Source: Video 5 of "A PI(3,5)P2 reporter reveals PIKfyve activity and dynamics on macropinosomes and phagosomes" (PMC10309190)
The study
The authors characterise a fluorescent reporter for PI(3,5)P2, a signalling lipid made from PI(3)P by the kinase PIKfyve, and use live imaging to study PIKfyve and this lipid during maturation of macropinosomes (vesicles formed when cells take up bulk fluid) and phagosomes.

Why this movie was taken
It follows the enzyme itself, rather than its product, around the time a macropinosome forms. A living Dictyostelium discoideum amoeba lacking its own PIKfyve (ΔPIKfyve) expresses PIKfyve-GFP; the knockout was used because contrast is better without the competing untagged protein. Single panel, one channel in greyscale: brighter means more PIKfyve-GFP. No separate marker of the fluid or membrane is shown. According to the caption, an asterisk marks the newly formed macropinosome. Spinning-disc microscopy, one image every 5 s; the printed clock runs from -40 s to 210 s, with time zero probably the macropinosome's formation (not stated). Scale bar 2 µm.

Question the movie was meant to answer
Where is PIKfyve-GFP in the cell, and does its signal around the marked macropinosome change over time, and if so when?

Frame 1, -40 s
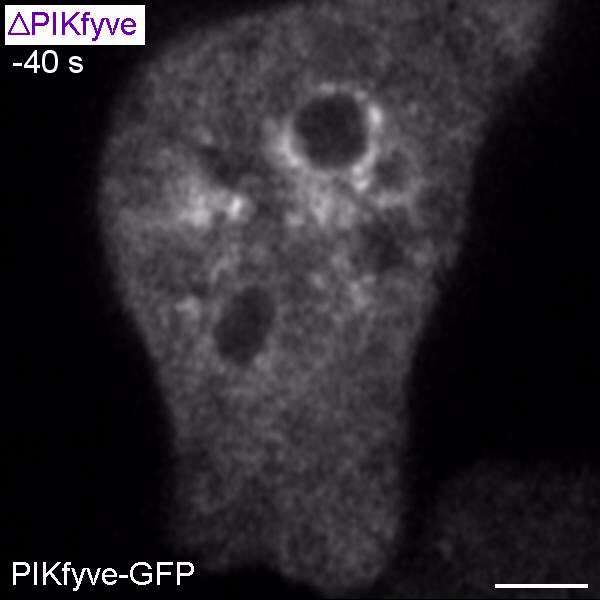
Dictyostelium amoebae feed by closing actin-driven cups around fluid, then process each macropinosome through endosomal maturation. In other work, new macropinosomes soon acquire PI(3)P, which PIKfyve binds through its FYVE domain and phosphorylates to PI(3,5)P2, a lipid needed for proper maturation and digestion. This cell lacks its own PIKfyve and carries PIKfyve-GFP instead, so the signal reports where the enzyme is, not whether it is active. The experiment will ask when the enzyme reaches a newly formed macropinosome.

Forty seconds before time zero, the cell already holds PIKfyve on internal compartments, over a diffuse signal that is probably a cytosolic pool. The enzyme surrounds one round vacuole, about 1.6 µm across, which is probably an earlier macropinosome already in maturation. Its coat is patchy, which could mean uneven membrane domains or small PIKfyve-bearing vesicles docked against it. More enzyme sits in clusters nearby, probably small endosomes. An oval compartment further down the cell excludes GFP but has no clear coat, so PIKfyve is selective; this could be the nucleus, the contractile vacuole or an endosome at another stage. The cell edge shows no enrichment, and no macropinosome is marked yet.

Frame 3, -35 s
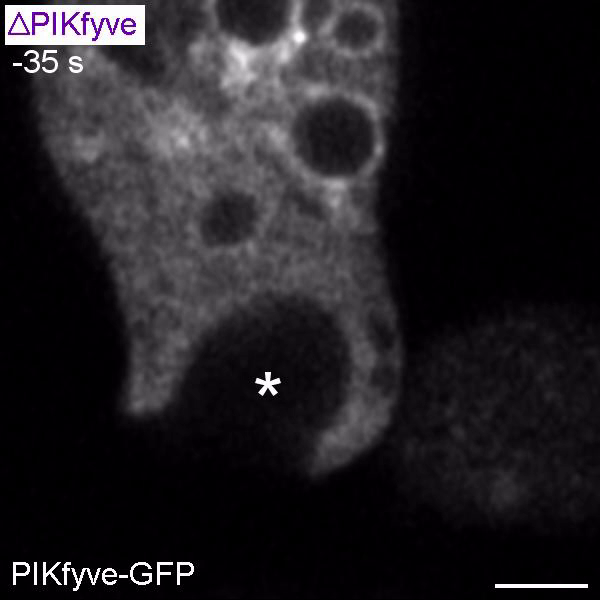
The amoeba is now shaping a macropinocytic cup: two arms of cytoplasm flank a fluid-filled hollow over 3 µm across, still open to the medium at the end that had only a shallow notch 5 s ago. The asterisk therefore marks a macropinosome in the making, which fits time zero being closure. In other work, PI(3,4,5)P3 and actin build such cups. PIKfyve is not enriched along the cup membrane, and the arms carry only the diffuse signal, as expected if its PI(3)P docking site is not made until after sealing.

So deep a cup in one interval may partly be a change of focal plane or cell position, since the neighbouring cell and the vacuoles have also shifted.

At least three internal vacuoles now carry PIKfyve rims, with bright clusters packed between them, so the enzyme coats several compartments at once. The uncoated compartment nearer the cup still lacks a clear rim, which supports selective recruitment.

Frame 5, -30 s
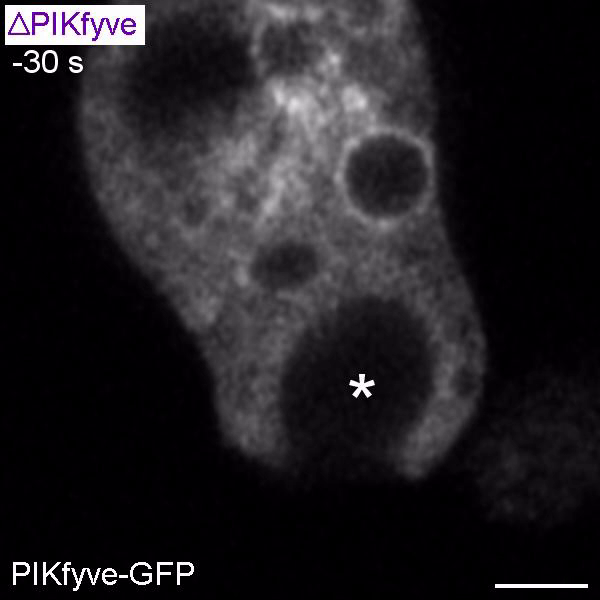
The amoeba is narrowing the mouth of its macropinocytic cup. The arm that lagged behind has now extended as far as its partner, and the gap between their tips has shrunk from roughly 3 to 2.4 µm, probably because actin polymerisation is driving the lip forward and inward. The hollow is rounder but still appears open to the medium. Faint signal across the mouth could be the lip curving around just outside the focal plane, so sealing cannot be claimed.

The cup membrane still shows no PIKfyve above the diffuse signal, even as it nears closure. The enzyme is therefore not being loaded in advance.

Deeper in the cell, the coated vacuole that lay near the cup 5 s ago keeps its size, but its rim is thinner and more even, and the bright beads that touched it are gone. Those beads were probably endosomes lying or docked against it rather than part of its own coat, although a focal change could also remove them. PIKfyve clusters nearby now include elongated streaks, possibly endosomal tubules or aligned vesicles. The uncoated compartment near the cup remains without a continuous rim.

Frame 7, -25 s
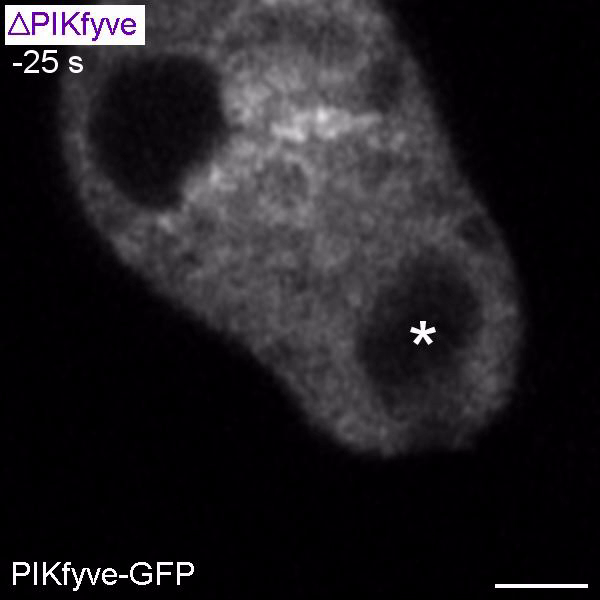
The amoeba is bringing the lips of its cup together. Cytoplasm now wraps most of the hollow, which has narrowed to about 2.6 µm, and the gap between the arm tips has dropped from about 2.4 to near 1.3 µm. Weak signal bridges the mouth, probably thin lip curving over it from above or below the focal plane, so closure looks close but is not shown. Continued actin-driven lip extension is the likely cause, although the optical section has also moved: the coated vacuole and the small uncoated one have both left view, so their disappearance is not evidence of fusion or coat loss.

The cup membrane still carries no PIKfyve rim. A larger compartment deeper in the cell, now sharply in focus at about 3 µm, also lacks a continuous coat, with only scattered PIKfyve spots along its inner side. Its size and its place beside the endosomal band make it probably the nucleus, from which a kinase as large as PIKfyve should be excluded; in Dictyostelium the centrosome is firmly attached to the nucleus (PMC5946106), and endosomes often gather near it. A contractile vacuole or a macropinosome at another stage is also possible, since no marker separates them. The endosomal PIKfyve clusters now lie in a band across the cell.

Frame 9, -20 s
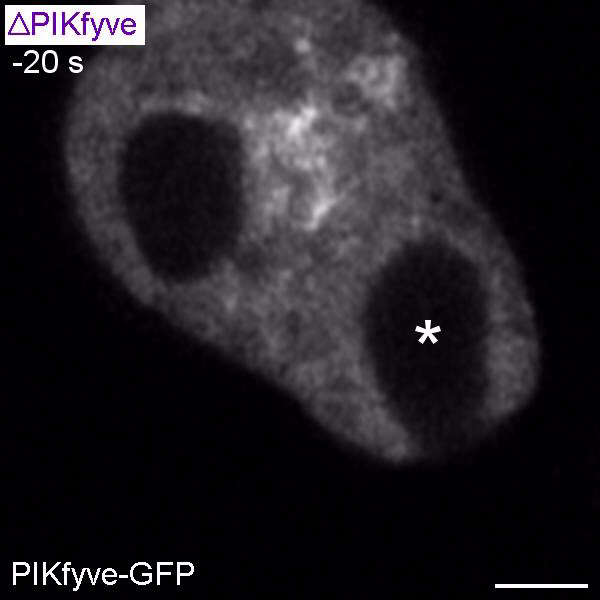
The amoeba has not sealed its cup. Cytoplasm still flanks a deep hollow, about 2.6 µm wide and 4.5 µm long, but the thick arms stand nearly 2 µm apart at the mouth, with only a very faint film between them. The hollow is also darker, so less cytoplasm lies above or below it in this optical section. The apparent narrowing to 1.3 µm in my last note was therefore probably at least partly a focal effect. The lip could also have relaxed briefly, but one plane cannot separate the two.

The cup membrane still carries no PIKfyve rim, as expected while it remains continuous with the plasma membrane.

Deeper in the cell, the large compartment now lies about 1.4 µm nearer the cup and still lacks a continuous coat. The PIKfyve-bearing endosomes beside it have changed from a transverse band to an irregular cluster, through rapid movement, focal drift or both. None is seen docking on the cup.

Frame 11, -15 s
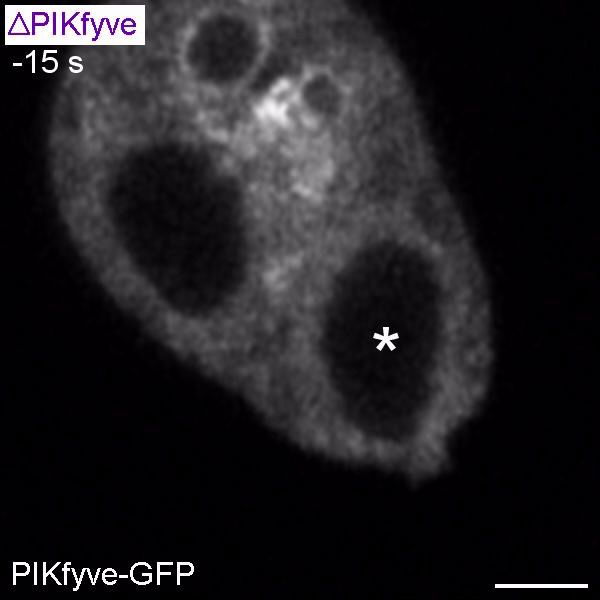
The amoeba has brought its lips together. A continuous band of cytoplasm, roughly 0.5 µm thick, now crosses the mouth that was nearly 2 µm wide, and a small ragged projection stands where the arms meet, probably the remains of the joined lips. The enclosed space is still about 2.5 by 4.3 µm, so the mouth closed without the cup collapsing. Membrane fusion probably follows or has just happened, but an opening above or below this plane cannot be excluded, and if time zero is sealing, one may persist for another 15 s.

The enclosing membrane still has no PIKfyve rim, only the diffuse signal, so contact between the lips does not itself recruit the enzyme.

Deeper in the cell, a PIKfyve-coated vacuole about 1.8 µm across is back in view, probably the earlier one, which would make its absence focal. A smaller neighbour has a weaker rim beside a bright endosomal cluster, while the large compartment remains uncoated.

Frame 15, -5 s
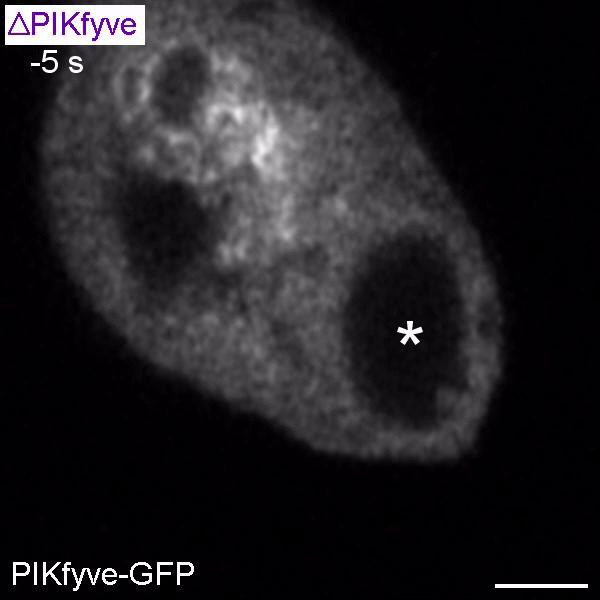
The amoeba is smoothing over the site where its lips met. The ragged projection shrinks to a blunt corner, and an unbroken wall of cytoplasm about 0.6 µm thick now surrounds the hollow, still about 2.6 by 4.3 µm. Two successive images with no visible mouth favour sealing, probably followed by withdrawal of the leftover lip, but one plane cannot exclude a remaining pore. A small knob of cytoplasm projects into the lumen beside the corner, possibly an infolded remnant of lip.

The macropinosome membrane still has no PIKfyve rim. If it has sealed, recruitment lags closure, as expected if PI(3)P must be made first.

Deeper in the cell, PIKfyve-bearing endosomes now show as small rings and bright strands clustered around a coated vacuole, none clearly docked on the macropinosome. The large uncoated compartment looks smaller, about 2.1 instead of 3 µm, but its hazier profile fits a cut nearer its edge, so a real change in size cannot be claimed.

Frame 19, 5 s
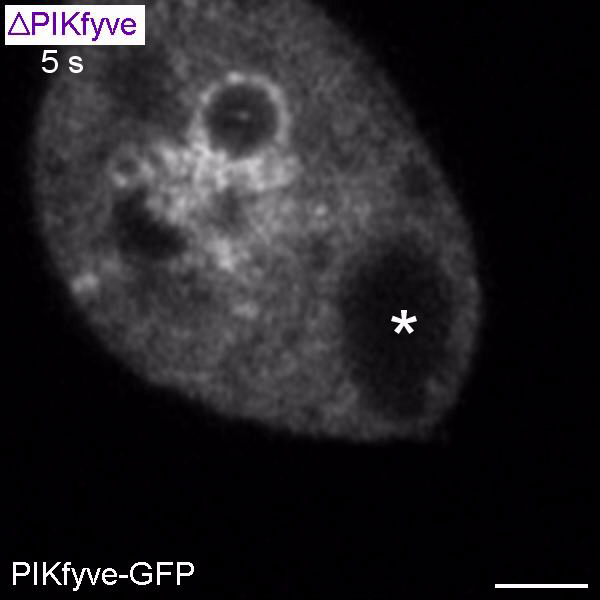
The amoeba now has an apparently sealed macropinosome that has not yet recruited PIKfyve. Cytoplasm has enclosed the space in every image since the lips met, and the outer corner is now rounder, which fits absorption of leftover lip. The macropinosome, about 2.4 by 3.9 µm, is slightly smaller in section, but its softer edge makes a focal shift as likely as shrinkage. Its membrane stays at the diffuse signal level, so any recruitment must come later, probably after PI(3)P builds up.

The lack of a rim is not a detection failure: an older vacuole about 2 µm across carries a nearly continuous PIKfyve coat, with brighter beads and an endosomal cluster against one side. At time zero a second coated vacuole lay close to the macropinosome, but it has left the section, with no evidence of fusion. The large uncoated compartment also looks smaller, as expected when the plane has clearly moved.

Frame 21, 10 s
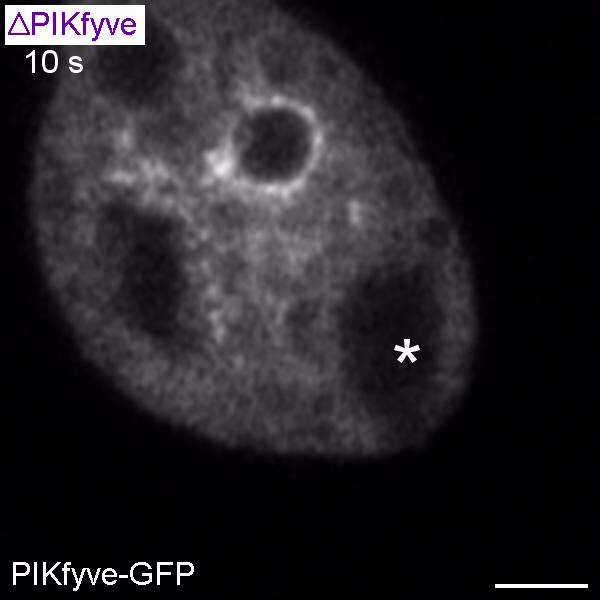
The amoeba has smoothed over the closure site, but the new macropinosome still has no PIKfyve coat 10 s after time zero. The leftover corner has merged into a rounded cell edge, as expected if lip membrane and cortex were reabsorbed after sealing. The macropinosome now measures about 2.1 by 3.4 µm in section. Its hazy lower end suggests that cytoplasm overlaps it in this plane, so real shrinkage cannot be claimed.

The enzyme stays concentrated on the older vacuole, which keeps its 2 µm size and beaded coat. The dense endosomal mass beside it has given way to one compact cluster against its wall and scattered spots deeper in the cell, through dispersal, focal shift or both. A small PIKfyve-bearing body lies about 1 µm from the macropinosome, but it is not docked.

The large uncoated compartment is again nearly 3 µm long; a return to full length within 5 s fits a moving plane better than emptying and refilling, as expected if this is the nucleus.

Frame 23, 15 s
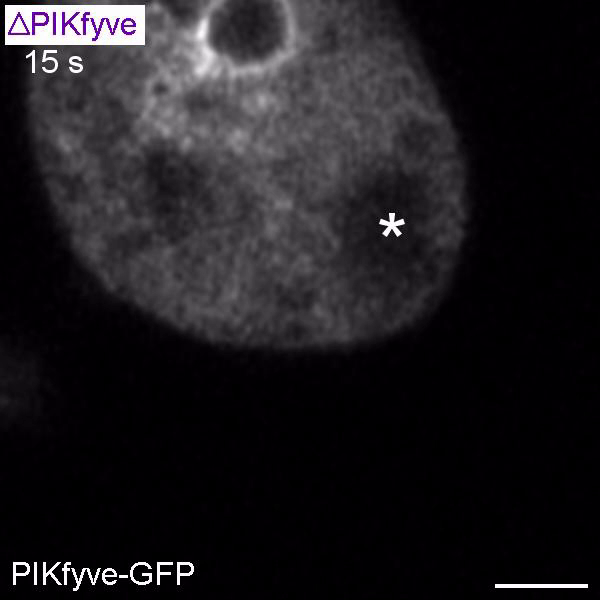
The new macropinosome still has no detectable PIKfyve coat 15 s after time zero, so the enzyme's arrival continues to lag apparent sealing. Its edge carries only the diffuse signal. However, its lumen is now hazier and smaller in section, about 2 by 2.8 µm, and the large uncoated compartment across the cell has blurred too. A focal change explains both better than simultaneous shrinkage, and it could hide a weak or patchy rim.

The cell edge and the coated vacuole have shifted together by about 2.4 µm, faster than these amoebae usually crawl, so this is probably mostly a field shift rather than migration. The vacuole has not moved closer to the macropinosome. It keeps its size and coat, with the strongest PIKfyve on the side facing the endosomal cluster, which now includes at least one small ring. The small PIKfyve-bearing body near the macropinosome is no longer visible; with no signal gained on the macropinosome, there is no evidence that it fused.

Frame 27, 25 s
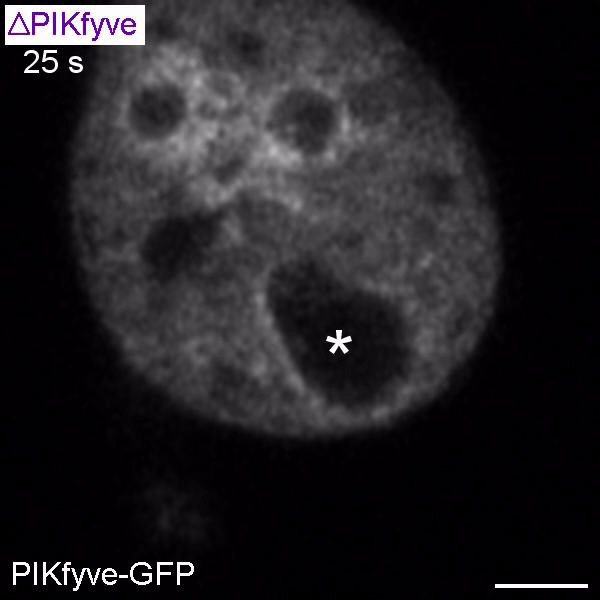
The new macropinosome is showing the first sign of PIKfyve recruitment. At 20 s its edge carries only a faint, broken line, but by 25 s a thin line slightly brighter than the adjacent cytoplasm follows the flank facing the cell interior, with weaker stretches elsewhere. When this membrane was last sharply in focus, around time zero, it had no such line, so sharper focus alone is an unlikely explanation. The enzyme is probably binding newly made PI(3)P directly from the cytosol, as no PIKfyve-bearing vesicle is seen docking or fusing. The signal is still far below that of the endosomal clusters, so this is onset at most.

The macropinosome is again about 2.4 by 3.7 µm in section, confirming that its apparent shrinkage was focal. Its tapered inner end suggests a membrane still settling or being pulled on. Two smaller coated vacuoles now flank the clusters; one is probably the older vacuole cut nearer its edge.

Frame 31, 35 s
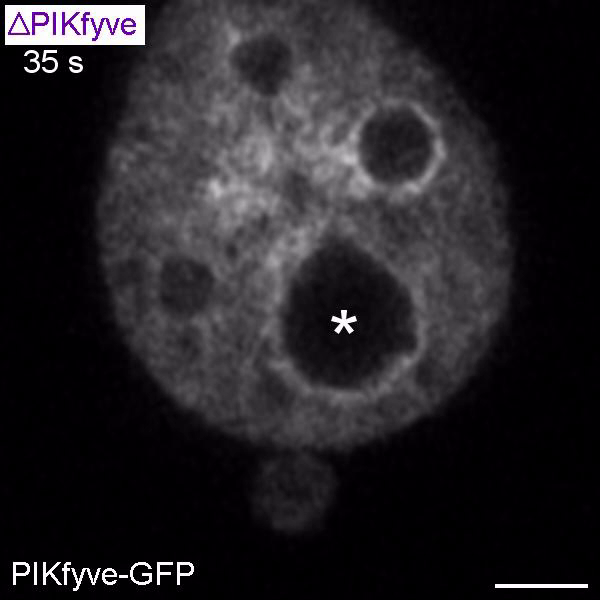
PIKfyve is now spreading around the new macropinosome. The thin line seen on one flank at 25 s is present on both flanks at 30 s, though weak, and by 35 s a more continuous rim follows the sides and outer end. Its persistence through changes in section supports real recruitment, probably as PI(3)P builds up across the membrane and binds more enzyme. The coat is still fainter than that of the older vacuole, which is back in sharp section, so loading is incomplete.

A broader band of PIKfyve borders the macropinosome's inner shoulder, on the side facing the endosomal cluster. Small endosomes may be gathering there, adding to direct recruitment from the cytosol, but none is seen fusing.

The macropinosome is also rounder, about 2.9 by 3.4 µm, with a blunter inner tip, as if its membrane were relaxing after closure, although a focal shift may contribute. A smaller compartment across the cell still has no coat, so recruitment remains selective.

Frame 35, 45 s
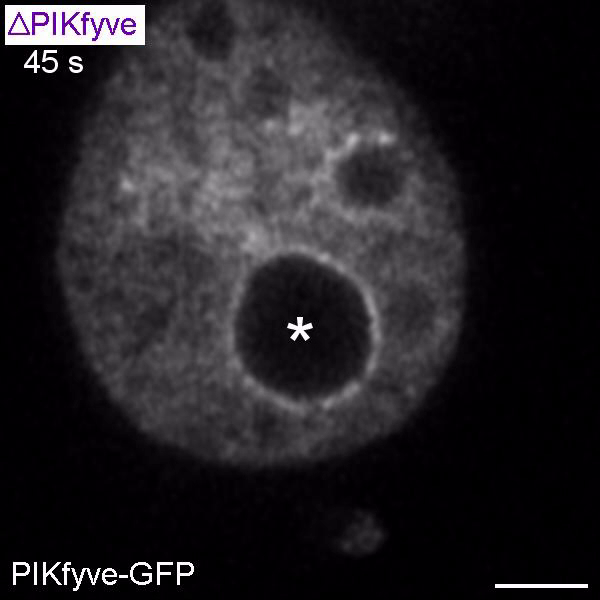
The new macropinosome now carries PIKfyve around almost its whole circumference, about 20 s after the first trace of recruitment. At 40 s the enzyme lines the sides and outer end, but the inner shoulder facing the endosomal cluster remains indistinct; by 45 s a thin rim also crosses the inner end. This broad, fairly even coat fits PI(3)P building up across the membrane and capturing cytosolic enzyme. A few small beads could be docked vesicles, but no fusion is visible.

The broad inner-shoulder band noted at 35 s has sharpened into this thin rim, so it may have been obliquely cut membrane rather than gathering endosomes, although one cluster still lies close by.

The macropinosome has lost its tapered inner tip and is now nearly round, about 3.0 by 3.3 µm, probably as its membrane relaxes. The older vacuole leaves the section at 40 s and returns smaller, with a patchy, beaded coat, so the plane has shifted and its apparent coat loss cannot be taken as PIKfyve release.

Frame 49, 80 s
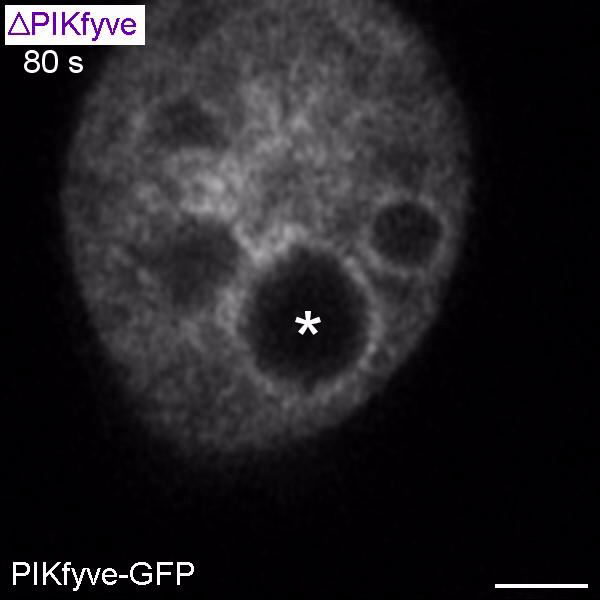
The new macropinosome holds the PIKfyve coat it had nearly completed by 45 s. Up to 75 s its rim stays about 1.5 to 1.7 times as bright as the cytosol, with no steady rise, so loading has largely levelled off, probably because binding to PI(3)P is now balanced by release. At 80 s the rim drops to about 1.4 times and looks broader and more beaded, in a smaller, softer section. A section just as small still gave about 1.6 times at 50 s, so size alone does not explain the drop; poorer focus or the start of enzyme release could.

A coated vacuole presses against the macropinosome's flank at 55 s, and one, probably the same, does so again at 70 s, when bright enzyme marks the junction. In other Dictyostelium work, late macropinosomes gather around new ones from about 25 to 30 s after closure and fuse with them (PMC8980073), but here a separate, intact vacuole is still present at 80 s, so contact is shown and fusion is not. PIKfyve-bearing endosomes also lie against the inner shoulder, notably at 65 and 80 s, and could dock there. The large neighbouring compartment remains uncoated.

The macropinosome's inner end turns angular at 50 s, draws to a point at 60 s and is round again by 65 s. My idea of simple relaxation after closure was therefore too simple; motors, cytoskeleton or crowding neighbours probably still deform the membrane.

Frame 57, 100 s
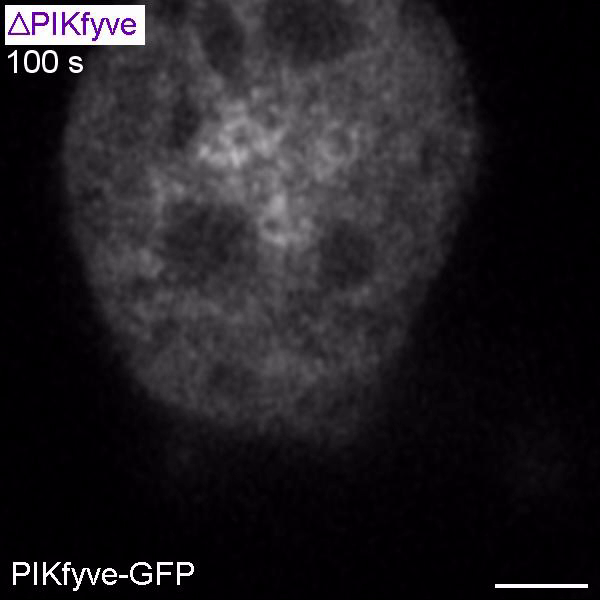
The new macropinosome is moving in and out of the optical section, so this interval does not show whether it keeps or loses PIKfyve. A weak rim remains at 85 s around a smaller, softer profile, the lumen is almost lost at 90 s, a hazy profile returns at 95 s, and no macropinosome is marked at 100 s. Its return argues against collapse or digestion at 90 s. Cytoplasmic flow, cell-shape change or focal drift could move it vertically, and cutting near its top or bottom would blur the coat. This supports a focal cause for the softening at 80 s.

The new section resolves parts of the PIKfyve clusters as small rings, some under 1 µm across, including one beside the macropinosome at 90 s. Many are therefore probably small endosomes carrying enzyme on their limiting membranes. That ring cannot be followed, so fusion is not shown. The large compartment still lacks a continuous coat, while the smaller dark one opposite cannot be identified securely.

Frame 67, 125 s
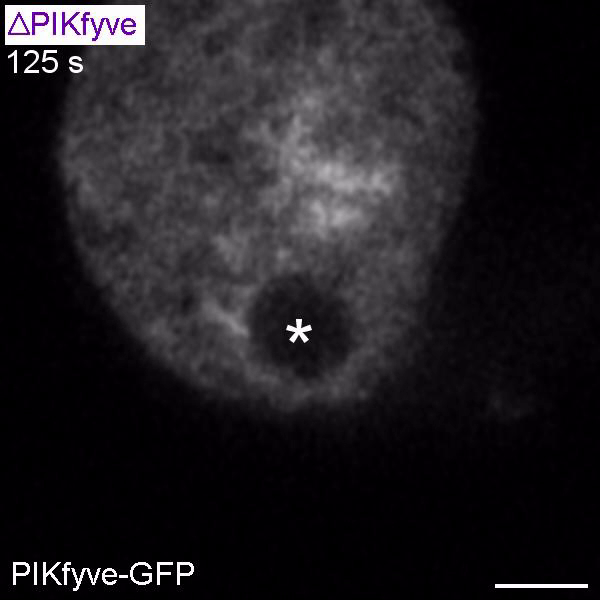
The marked macropinosome is probably back in section, with little PIKfyve on it. A faint, hazy profile returns at 115 s, and a round vacuole about 2 µm across is in view at 120 s and marked at 125 s. It reappears within about 0.7 µm of where the macropinosome was last seen, in a cell whose outline has barely moved, and no cup is seen closing. Vertical movement out of the plane and back therefore explains it better than a new vacuole, although continuity cannot be followed from 100 to 110 s.

Its rim is at most a faint, broken line, about 1.2 times the cytosol, instead of the nearly unbroken coat of 75 s. A cut just as small looked about equally weak at 85 s, so this section alone cannot separate enzyme release from an off-centre cut. Release would be timely: in other work PIKfyve-GFP stays on phagosomes only from about 30 to 120 s after engulfment (PMC13143211).

One bright PIKfyve strand, about 1 µm long, touches its flank, perhaps a tubule or aligned endosomes; fusion is not shown. Deeper in the cell, the endosomal cluster keeps its strong signal while its rings rearrange into denser bands, so PIKfyve has not left endosomes generally.

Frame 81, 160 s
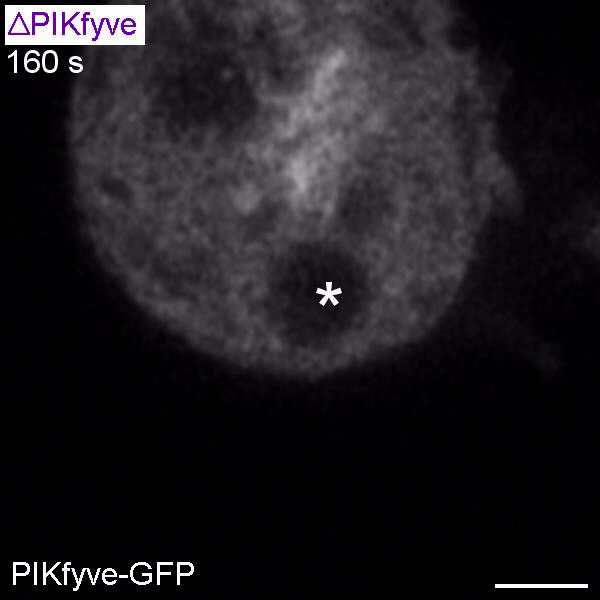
The marked macropinosome keeps only a weak, broken PIKfyve coat for another 35 s. The coat is clearest at 150 s, when the vacuole is cut sharply at about 2.4 µm and a thin rim follows its inner end and one flank, about 1.3 times as bright as the cytosol. A section of the same size gave about 1.6 times at 50 s, so about half of the bound enzyme has probably been released. At 160 s a smaller, softer section shows almost none. A younger vacuole before full recruitment fits less well, because the rim does not build up over these 35 s, whereas the new macropinosome loaded within about 20 s.

Release need not mean that PI(3)P is gone: in other work this lipid stays on phagosomes for at least 50 min, far longer than PIKfyve (PMC13143211), so another signal probably lets the enzyme go.

The PIKfyve-bearing endosomes approach the vacuole's inner side and touch it, in this section, at 130 to 140 s, then lie apart from 145 s. The coat gains nothing lasting, so passing alongside is likelier than fusion, although brief docking is possible. A few small spots remain beside it at 155 s, near a small uncoated compartment.

Small projections also form at one flank of the cell by 155 s, probably actin-driven, without PIKfyve enrichment.

